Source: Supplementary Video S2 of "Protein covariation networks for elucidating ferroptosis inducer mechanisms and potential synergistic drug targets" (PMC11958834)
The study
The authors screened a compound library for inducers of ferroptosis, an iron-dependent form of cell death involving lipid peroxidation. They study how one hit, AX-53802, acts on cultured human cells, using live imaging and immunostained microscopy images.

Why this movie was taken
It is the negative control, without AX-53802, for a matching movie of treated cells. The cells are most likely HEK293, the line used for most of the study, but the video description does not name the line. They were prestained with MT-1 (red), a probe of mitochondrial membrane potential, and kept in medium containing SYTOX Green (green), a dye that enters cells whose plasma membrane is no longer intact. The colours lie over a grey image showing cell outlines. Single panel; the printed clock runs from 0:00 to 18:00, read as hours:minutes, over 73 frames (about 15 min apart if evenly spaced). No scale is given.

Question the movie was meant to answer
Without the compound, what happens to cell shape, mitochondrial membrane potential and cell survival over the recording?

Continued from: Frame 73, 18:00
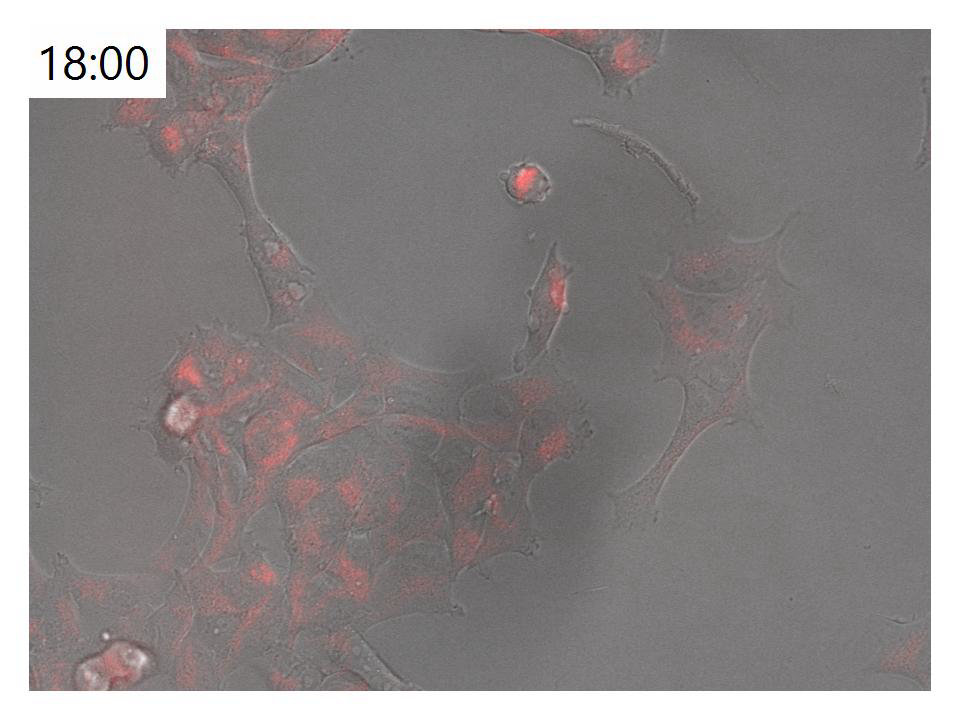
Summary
These cells, probably HEK293, survive by keeping two barriers: a polarised inner mitochondrial membrane that holds MT-1 and a plasma membrane that excludes SYTOX. Neither visibly failed from 0:00 to 18:00 while the cells divided and rebuilt their network, although MT-1 dimmed early. Cells detached from neighbours, rounded into spheres with MT-1 spread through them, cleaved into lobes, often blebbed, then flattened. Examples came at 1:45, 3:45, 4:45–5:45, 11:45–12:45, and in bursts at 7:15–8:15 (at least six divisions) and by 14:30. Some spheres showed a pale, MT-1-poor band (7:15, 14:00), probably a chromosome plate. Cleavage usually took 15 minutes or less once it began, and most daughters respread within about an hour. Actomyosin rings and cortical tension are the likely drivers, though neither they nor chromosomes were labelled.

Between divisions, cells pulled contacts apart and built new ones. A strap crossed the hole by 9:30, the hole's lower rim broke by 11:15, the chain snapped by 15:15, and a new bridge reached the central colony by 18:00. Recoiled cells often blebbed, then usually respread, so blebbing here was mostly reversible.

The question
The movie answers it clearly for shape, well for survival of visible cells, and only partly for mitochondrial potential. Without the compound, cells keep changing between spread, tapered, round and divided forms (1:45, 4:45, 11:15) without progressive collapse. No visible cell showed clear SYTOX uptake through 18:00, whereas in the matching treated movie SYTOX-positive cells appear from about 2:00 and accumulate. The field shifted and some cells left view, so their fates are unknown; SYTOX exclusion also cannot rule out early apoptosis. MT-1 per cell area fell by about 30% by 1:45 and by half by 2:45, then stayed nearly level to 18:00 through many divisions. That plateau argues against progressive depolarisation. The early fall could be leakage, redistribution, flattening, bleaching or a modest potential loss. Treated cells dimmed by only about 13% in their first two hours, so bleaching alone is unlikely if both were imaged alike, although their rounding may have hidden a loss.

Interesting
First, mitotic cells kept tethers, and daughters spread along them (1:45–2:15, about 8:15). One tether carried MT-1, probably mitochondria. In other cells retraction fibres preserve the mother's shape and guide respreading [PMC7614879], so I am fairly sure they do so here. Sever fibres by laser or use micropatterns, with membrane and mitochondrial labels.

Second, two isolated cells alternated between blebbed or compact and more spread shapes for hours while holding MT-1, one from 5:00 until it joined the colony about 15:00. The other, detached by 12:45, stayed compact from 15:45 to the end. Weak adhesion with high cortical contractility is likelier than apoptosis; partial adhesion loss is known to trigger actomyosin-dependent rounding [PMC10165398]. I am fairly sure for the first, which recovered, and less so for the second. Test with a caspase reporter, mild ROCK or myosin inhibition, and a more adhesive coating.

Third, an isolated cell split into two lobes by 12:00, yet formed one teardrop outline by 13:00 and one tapered cell by 14:15, with no sister reappearing. Furrow regression could have left a binucleate cell, but overlap is possible, its nuclei cannot be resolved, and I am unsure. Label histones and membrane, image every minute or two in 3D, and count how often this occurs at lower light dose and without MT-1.

